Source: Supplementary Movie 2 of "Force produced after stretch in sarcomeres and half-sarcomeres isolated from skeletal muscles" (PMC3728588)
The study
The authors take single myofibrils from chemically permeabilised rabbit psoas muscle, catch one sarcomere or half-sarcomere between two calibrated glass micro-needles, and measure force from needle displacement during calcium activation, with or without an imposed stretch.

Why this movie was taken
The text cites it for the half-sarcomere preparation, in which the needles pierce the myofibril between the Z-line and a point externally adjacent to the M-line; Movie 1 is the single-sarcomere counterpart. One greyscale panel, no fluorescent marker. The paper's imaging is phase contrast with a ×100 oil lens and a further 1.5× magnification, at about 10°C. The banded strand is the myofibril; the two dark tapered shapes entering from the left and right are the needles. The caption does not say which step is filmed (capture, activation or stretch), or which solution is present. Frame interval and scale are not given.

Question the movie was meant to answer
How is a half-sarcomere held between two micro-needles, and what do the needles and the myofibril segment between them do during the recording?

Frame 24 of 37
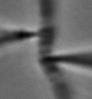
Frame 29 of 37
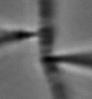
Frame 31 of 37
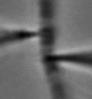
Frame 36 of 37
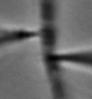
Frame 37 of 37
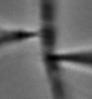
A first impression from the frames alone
Sarcomeres outside the needles shorten late while the held segment stays nearly isometric. Seen: the A-bands beyond each needle creep inward from opposite sides. The I-bands narrow and do not recover, while the held A-band stays nearly in place and the needle gap closes only slightly. Established: calcium-activated crossbridges pull thin filaments inward, so the A-band keeps its length and the I-band narrows. Inference: activation probably begins within the recording and the needles shield the held segment from most of the shortening. Earlier gap changes reversed and had no matching I-band change. Titin recoil after slackening of the far ends remains possible, and neither the solution nor the calcium level is known.

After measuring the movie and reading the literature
Muscle units outside and inside needles shorten together
Late in one clip of a single muscle strand, the pale bands narrow beyond both needles and also between them, which is what the start of a calcium-triggered contraction would look like, although the trigger itself was not recorded.

The cause cannot be tested here: no solution record, force trace or inhibitor accompanies the movie, and in Movie 1 the outer strand does not shorten (0 of 1). What follows concerns one strand and one event.

Muscle shortens because myosin in the A-band pulls thin filaments inward; A-bands keep their length and the paler I-bands narrow. The first reader saw this late in Movie 2 beyond both needles and thought the held half-sarcomere was nearly spared.

The outer narrowing is real. Beyond the left needle the I-band falls from 10.8 to 8.7 px, 9 of 9 late frames lying below everything earlier, from about frame 27-28. The outer A-band slides as a block and the held A-band keeps its length within 2%, so tilt and focus do not explain it. Beyond the right needle it falls from 11.4 to 9.9 px, but only 5 of 9 late frames leave the earlier range. That strand first swings and straightens, perhaps from solution flow; this is inference.

The held stretch shortens too. From the held A-band to the right needle, 14.7 px becomes 13.0, with the last 4 of 4 frames below the earlier minimum. The needle gap itself, however, closes only 6.5% and ends within its earlier range, 0 of 9 frames below its minimum. The upper outer I-band loses 0.4 px more than the inside, while the lower one loses no more. So shielding by the needles is not established, and 'nearly isometric' is too strong. The reader also missed that the left needle's earlier 2.3 px shift lasted and squeezed the I-band above it.

In Movie 1 the gap closes from 58.8 to about 52.4 px with A-band length nearly kept. Its outer band barely follows while the needle moves away from it, so that outer stretch lengthens. Its outer strand is out of focus and may be held elsewhere.

Calcium activation fits best. The protocol switches from relaxing solution to pCa 4.5, and the paper reports varying shortening and plots it for a half-sarcomere (Fig. 1B). Titin recoil and flow are less likely but open.

All four figures were viewed. The text read does not report the outer sarcomeres. Shortening of sarcomeres in activated rabbit psoas myofibrils is established (PMC10808998), so what is left is a small, expected detail: the end of Movie 2 probably shows activation.

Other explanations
1. Titin recoil after the far ends slacken (about 11%). For: keeps A-band length; starting length of about 2.6 µm allows some recoil; the lower strand swings before shortening; less pull from the lower tail could itself let the right needle move inward. Against: needs near-simultaneous release on both sides. Movie 1's inside shortening occurs without its outer strand following, but that is another preparation.
2. Solution flow or needle movement as main cause (about 6%). For: the lower strand's swing starts around frames 20-25 and right-needle drift may too; the earlier left-needle step did squeeze the upper I-band. Against: left needle static in frames 28-37; bands on opposite sides move towards each other.
3. Tilt or focus (about 2%). Against: A-band length, strand width and sharpness. The lower strand's tilt does change in plane, and was followed.
4. Edge-fit error (about 1% upper side; about 10% for the lower side taken alone, since only 5 of 9 late frames leave the earlier range).

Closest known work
Nearest: PMC3728588 (opened): same preparation; activation shortens the held half-sarcomere. Differs: outer sarcomeres not measured.
PMC10808998 (opened, passages): single sarcomeres in activated rabbit psoas myofibrils shorten or lengthen on activation. Same: sarcomere shortening on activation in this muscle. Differs: whole myofibrils, with no needle-isolated segment described in the passages.
PMC4453107 (opened, passages): single sarcomeres between one compliant and one rigid needle, activated by solution exchange; outer sarcomeres not mentioned in the passages.
PMC7726039 (opened, passages): myofibrils between two needles with one sarcomere inactivated; differs in that tails are not measured in the passages.
PMC9092595 (opened, passages): review; light microscopy needs about 100 nm change for reliable detection. The upper outer change here is about 240 nm per sarcomere on the assumed scale.
Left as new: only that the tails beyond the needles visibly shorten in this one movie, which follows from ordinary activation.

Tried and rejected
My earlier draft said the outside-inside difference was within scatter; the bootstrap shows a small excess on the upper side, so that wording is withdrawn. Held Z-line tracking failed after about frame 32, so the half-sarcomere proper (M-line to Z) was not followed to the end; 'inside' means held A-band edge to right needle, and includes part of the next half-sarcomere. The A-to-A period across the right needle includes a stretch beyond that needle. First lower-edge fit was unreliable in frames 36-37 and was replaced. Movie 1's upper Z-line is unstable after frame 31 and was not used. Force was not calculated: needle stiffness and scale for this movie are unknown.

